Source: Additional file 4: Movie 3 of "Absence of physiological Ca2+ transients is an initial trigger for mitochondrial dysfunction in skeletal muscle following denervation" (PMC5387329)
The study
The authors cut the sciatic nerve in one hind limb of adult mice, with a sham operation on the other limb. After 24 h they isolate single fibres from the flexor digitorum brevis, a foot muscle, and image mitochondrial activity in the live fibres under different treatments.

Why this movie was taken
It shows one denervated fibre incubated with 1 µM cyclosporine A (CsA) for 30 min before imaging. CsA binds cyclophilin D and inhibits opening of the mitochondrial permeability transition pore; it also inhibits calcineurin. The mice express mt-cpYFP (green), a sensor in the mitochondrial matrix; its transient brightenings, called mitoflashes, are taken to reflect ROS-related mitochondrial metabolism, though pH may contribute. Single-panel confocal time series (40x objective, room temperature), 100 images at 1 s per frame. The sensor was excited at 405 and 488 nm in alternation; the file does not say which is shown. No clock or scale bar.

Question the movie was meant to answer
Where, when and over how large an area does the mt-cpYFP signal change in a denervated fibre treated with CsA?

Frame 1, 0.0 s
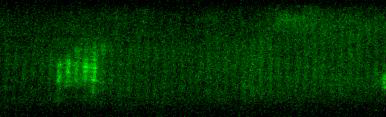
This is a single foot-muscle fibre, 24 h after its motor nerve was cut. Its mitochondria lie between the myofibrils, and in mammalian fast fibres they typically run as transverse rows beside the Z-lines with some lengthwise links. They respire to supply ATP, and the matrix sensor mt-cpYFP shows the rows as faint, regular cross-striations along most of the fibre. In a mitoflash, a mitochondrion or connected group briefly brightens, reflecting a burst of ROS-related metabolism, matrix alkalinisation, or both. In other work, denervation raises mitochondrial ROS output. CsA tests whether permeability-pore opening contributes, though its block of calcineurin could also matter.

Most of the network is now at a low baseline, but one cluster deep in the fibre already has a high mt-cpYFP signal. It spans about five or six neighbouring rows and stops abruptly at its edges. Bright lengthwise bridges join some rows, so these mitochondria may be electrically or structurally coupled and flashing as a unit. A second small bright spot is cut off at the end of the field, and a diffuse brighter patch near one fibre margin may be subsarcolemmal mitochondria. Whether any of these is a flash or a stably bright region depends on whether it fades.

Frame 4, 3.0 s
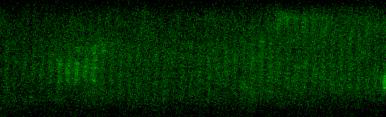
The bright cluster is a mitoflash in its recovery phase: its mt-cpYFP signal falls steadily over 3 s, though the rows still stand slightly above the surrounding network. Bleaching is an unlikely cause, because the rows lose about 30–45% of their signal while the quiet network loses only about 6%. The matrix is probably returning to its resting state as superoxide is cleared, alkalinisation reverses, or both.

The rows fade in place, without recruiting neighbours, so the flash stays confined to this group. They recover over the same few seconds, which fits a coupled unit, but not in perfect step: the rows joined by bright bridges lose their lead first, while two rows on the opposite side stay brighter until about 2 s. Individual mitochondria may therefore reset at their own rates.

The spot at the field edge and the patch near the fibre margin both persist, so neither has yet behaved like a brief flash. This flash occurred despite CsA, so the drug has not abolished such events, but one event cannot show whether it reduces their frequency.

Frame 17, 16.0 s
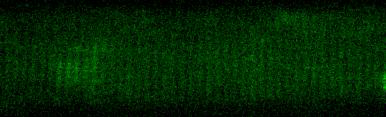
The same group of mitochondria flashes a second time. Its mt-cpYFP signal stays low until about 8 s, starts up at 9 s, is strongly raised by 10 s, remains high at 12 s, and falls back through 14 s to near its resting level at 16 s. The first flash therefore left the matrix able to reset and fire again within seconds, which argues against lasting damage or permanent depolarisation.

The same five or so rows rise within the same sharp borders, suggesting a stable functional unit, probably coupled mitochondria sharing a local trigger. A weaker rise extends into adjoining mitochondria on one flank, where it has largely faded by 14 s while the core rows are still bright; some of this could be out-of-focus signal.

Elsewhere no new site fires, so the event does not propagate. The spot at the field edge persists, but the patch near the fibre margin has faded smoothly by about a quarter since the start, roughly twice the loss in the quiet network. It has no onset or abrupt end, so it may be a slowly relaxing group rather than a simple bright region.

Repeated firing under CsA suggests that CsA-sensitive pore opening is not strictly required here, although incomplete block remains possible. In innervated foot-muscle fibres, CsA did not change flash frequency or size either (PMC2946926).

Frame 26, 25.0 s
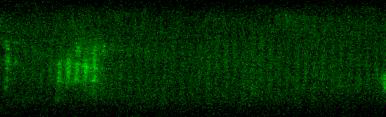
The same five-row mitochondrial group fires a third time, and a separate site now flashes too. The first group settles to a weak residual mt-cpYFP signal by 18–20 s and is little changed at 22 s. It starts up at 23 s, about 14 s after its previous onset, and is high at 24–25 s. All five rows rise together within the earlier borders, which strengthens the case for a coupled unit with a recurrent local trigger. The interval probably reflects recovery plus a variable wait for the next trigger.

The new event, only just starting at 24 s, lights a single transverse row near the opposite end of the field from the persistent edge spot. The row runs across roughly half the fibre's width with faint side branches. In the same second, mitochondria between it and the five-row group gain a weak haze, about a fifth above their earlier level and without clear rows. This haze is probably out-of-focus light from a larger flash beyond the field edge or at another depth, so the single row may be only the in-focus part of its unit.

No front is seen passing between the two sites, which argues against a wave through the network, although onsets about a second apart leave a shared trigger or coincidence possible. With CsA present, more than one unit can therefore still flash.

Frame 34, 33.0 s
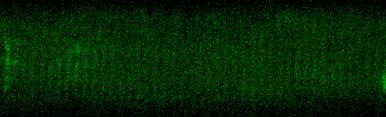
The five-row group holds its third flash as a plateau and then resets quickly. Its mt-cpYFP signal stays high from 24 s to about 30 s, has collapsed in most rows by 32 s, and is near baseline at 33 s, lower than the residual level between its earlier flashes. This high phase outlasts that of the second flash, so duration is not fixed even within one unit. A long plateau with a rapid end probably means the trigger, or the altered matrix state, is sustained and then terminated, rather than simply decaying from a brief burst.

The end is again uneven: the two rows on the side away from the flashing single row reset first, by 31 s, while the central row and the outermost row on the other side are still raised at 32 s. A small patch in line with the central row stays raised after that row has almost reset, so mitochondria along one row need not recover together. Coupling may therefore synchronise onset more tightly than recovery.

The separate single row stays at an unchanged high level, so its event is already at least 8 s long and has outlasted the group's. No new site fires.

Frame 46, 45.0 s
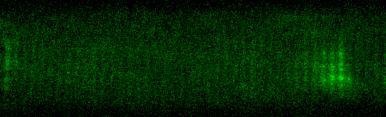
A third multi-row mitochondrial group now flashes, at the far end of the field from the five-row group, and it is recruited row by row. Its outermost transverse row and a lengthwise link rise faintly at 42–43 s and strongly at 44 s, the second row follows within about half a second, and the third by 45 s, with weaker rows beyond them. Activation therefore passes from the field-edge side toward the middle of the imaged segment. The link is among the brightest parts, so matrix or electrical continuity along it probably recruits neighbouring rows. This stepwise onset weakens the idea that coupling makes rows start together.

The nearby edge spot, bright since the start, dims from 41 s and is largely gone by 43 s, just as this group starts. It therefore looks like a very long flash rather than a stable bright region; the coincidence in time may be chance.

The five-row group does not fire fully, but at 36–38 s its central row and the small patch in line with it brighten weakly and fall back, with only slight changes in the other rows. This is probably a trigger that failed to recruit the unit. The patch then fades to baseline by about 43–44 s. The separate single row stays at full level after about 20 s. Under CsA, flash durations thus range from seconds to tens of seconds.

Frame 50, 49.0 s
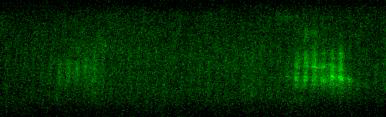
The third group completes its recruitment in two steps. The outer three rows reached half of their mt-cpYFP rise one after another over about 1 s; the inner three follow about 1 s later, almost together, by 46 s. All six then hold a plateau to 49 s behind a sharp border. The pause suggests two sets of rows joined by a weaker or slower connection. Depolarisation or a diffusible signal such as ROS probably passes through the lengthwise bridges and stops where the connections end; in innervated foot-muscle fibres most flashes come with a local depolarisation (PMC2946926), but nothing here reports potential. A small patch toward one fibre margin lights with the inner rows, so it may share a connection outside the focal plane.

The separate single row, still at full level at 44–45 s, drops to about a third at 46 s and is at baseline by 47 s, so its roughly 20 s flash ends abruptly. The diffuse haze beside it falls at the same time, which fits a common source.

The original five-row group fires a fourth time, rising faintly at 48 s and clearly by 49 s in the same five rows. The mitochondria between the two groups stay at baseline, so no wave links them.

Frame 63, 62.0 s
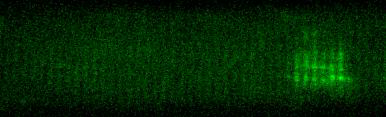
The five-row group completes a short flash and resets while the six-row group stays locked in its high state. The five-row group's mt-cpYFP signal strengthens to 51–52 s, turns patchy by 53 s and is near baseline by 55–56 s, so this flash lasts under about 8 s. A weak rise spreads into one flank and fades before the core rows, as in the second flash. Its central row is already weak at 52–53 s, whereas it lingered last time, and two rows on the opposite side from the six-row group now fade last, at 54 s. Recovery order therefore probably depends on each row's momentary state as well as on fixed wiring.

The six-row group holds its plateau for over 15 s without gaining new rows. Its transverse rows and lengthwise bridges all keep their level within about 3%, so there is no sign yet of decay from a brief burst. The altered matrix state is probably being actively sustained. One group's reset does not end the other's flash, so termination appears local.

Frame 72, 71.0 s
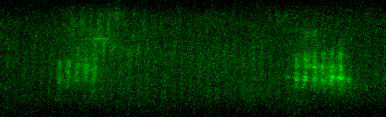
The five-row group flashes again, probably for the fifth time, and this activation is gradual and wider than its core. Its mt-cpYFP signal is near baseline at 66 s, faintly raised at 68 s and stronger at 70–71 s, so the rise takes seconds rather than a single frame. Its last four onsets are about 14, 24 and 20 s apart, which suggests an irregular local trigger rather than a fixed-period oscillator.

Mitochondria on the flank toward one fibre margin also brighten, faintly at 68 s and clearly by 70–71 s. They now resolve into separate rows and a short lengthwise bridge, so at least part of this weaker signal comes from real recruitment, not just out-of-focus light. The flank is probably a loosely coupled neighbour, although a shared trigger is possible.

The six-row group holds its plateau beyond 25 s within the same borders. Its sustained state does not spread along the fibre, and most mitochondria between the groups stay at baseline.

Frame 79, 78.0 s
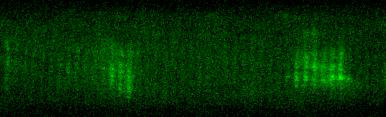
Activity now appears to shift from the five-row group to mitochondria beside it. The five-row group holds its plateau to 76 s, drops at 77 s and is near baseline at 78–79 s. Its flank toward the fibre margin, including the lengthwise bridge, fades earlier, by about 73–74 s, as a loosely coupled neighbour might.

Three rows just beyond it, on the side of the six-row group, are faintly raised at 75–76 s, while the five-row group is still high, then surge between 76 and 78 s. The surge falls within about a second of the five-row group's collapse, and the row nearest that group leads slightly. This timing fits a local signal, such as ROS, a brief depolarisation or Ca²⁺, priming the neighbour. Coincidence remains possible, because the one row lying between them is only moderately raised, partly by blur from both sides. Coupling between units may therefore be weak.

The single row at the nearby field edge refires: it rises gradually from 72 to about 75 s and stays raised, with the same haze beside it as in its first flash. The six-row group remains high beyond 30 s, so brief and prolonged flashes coexist under CsA.

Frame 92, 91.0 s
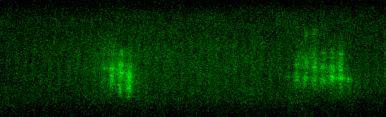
The three-row group has entered a sustained high state, while its five-row neighbour stays at rest. The three rows hold their raised mt-cpYFP signal from 78 to 91 s, brightening somewhat, and a short lengthwise branch toward the five-row group persists without recruiting more rows. The last trace of the five-row flash has gone by 80 s, and that group does not refire by 91 s, about 23 s after its last onset. This pause is still within its earlier intervals, but it shows that a flashing neighbour is not enough to trigger it promptly. Any coupling is therefore weak, one-way or limited by a refractory period, and the earlier apparent handover may have been coincidence.

The single row at the field edge stays raised to 82 s and is near baseline by 84 s, a flash of roughly 10 s with an abrupt end. The six-row group stays high beyond 45 s within the same borders, so its matrix change is probably still actively maintained. CsA prevents neither these long states nor rapid resetting elsewhere.

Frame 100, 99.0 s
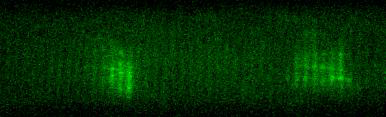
Both active groups stay in their sustained high state to the end of the recording, and no new unit fires. The six-row group has now been raised for more than 50 s. From about 93 s its mt-cpYFP signal starts to weaken, and by 97–99 s it has lost roughly 10–20% of its rise, in the transverse rows and the lengthwise bridge alike; the bridge stays the brightest part. The three-row group stays level over the same seconds and the fibre does not shift, so general bleaching or movement is an unlikely cause. This is probably the start of a slow relaxation of the matrix state, quite unlike the abrupt resets seen elsewhere, though a local change of focus cannot be excluded. The three-row group stays strongly raised beyond 20 s within the same borders.

The five-row group is still silent about 31 s after its last onset, longer than any earlier interval. Its sustained neighbour may be using up or suppressing a shared trigger, but irregular timing alone could explain the pause.

In this CsA-treated fibre, flashes therefore remain local, recurrent and very variable in duration. This fibre alone cannot show whether CsA changes their frequency or area.

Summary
Mitochondria in this denervated, CsA-treated fibre work as small, bounded units. Transverse rows joined by lengthwise bridges raise their matrix mt-cpYFP signal together, while most of the network stays at baseline. A five-row group was already high at 0 s and fired again at about 9, 23, 48 and 68 s, always in the same rows. It reset each time within about 10 s, so its mitochondria recovered enough to repeat. A weak rise centred on its central row at 36–38 s failed to recruit the group.

A single row at one field edge stayed raised from 25 to about 46 s and again from 72 to 83 s; a haze beside it suggests a larger flash mostly out of view. A six-row group recruited its rows in two steps from 43 to 46 s, then stayed level until it began to weaken at about 93 s. Three rows beside the five-row group rose at 76–78 s and also stayed high. Lengthwise connections probably spread depolarisation or a diffusible signal within each unit. Each rise may reflect a ROS-related burst, alkalinisation or both; this signal cannot separate them.

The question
The movie answers it clearly for where and when, and partly for area. Flashes arise in a few fixed groups toward the two ends of the field, and the middle stays quiet. The five-row group is high at 0, 25 and 71 s, and weakly so at 49 s; the single row is high at 25 s; the six-row group from 49 to 99 s; the three-row group at 99 s. Each multi-row group covers about 2–4% of the visible fibre at half its rise. If rows are one sarcomere apart, groups span about 5–12 µm lengthwise, but there is no scale bar.

The study's untreated denervated fibre behaves differently: one event recruits roughly 35 neighbouring rows, another about ten rows repeatedly, and up to about 70% of the fibre is clearly raised at once. Here that share is at most about 13%, and in the sham fibre about 6%, mainly one group of about nine rows. This fits CsA limiting how far flashes spread, but with one fibre each it is only suggestive. In innervated foot-muscle fibres CsA did not change flash frequency or properties (PMC2946926), so any effect may depend on the denervated state.

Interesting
1. Brief and sustained states coexist: the five-row group resets in seconds, while the six-row group stays high for over 50 s. The sham fibre also shows a group held high for about 40 s, so the long state needs neither CsA nor denervation. It may be a maintained change in matrix pH or potential. The difference is clear, the cause unknown. Imaging TMRM with a matrix pH sensor, for longer, would test it.

2. Lengthwise bridges are among the brightest parts of the six-row group and appear with its first row. Recruitment then runs row by row from that side, pauses for about 1 s, and takes in the last three rows almost together. The bridges may carry the signal and set the unit's borders. I am fairly confident of the sequence, less of the bridges' role. Matrix photoactivation, laser cutting of a bridge, or electron microscopy of the same region would test it.

3. The three-row group rises within about a second of its five-row neighbour's reset, its nearest row slightly ahead, and the neighbour then stays silent for its longest interval, about 31 s. Weak coupling or competition for a trigger is possible, but with one example confidence is low. Cross-correlating many longer recordings, or photostimulating one group, would test it.

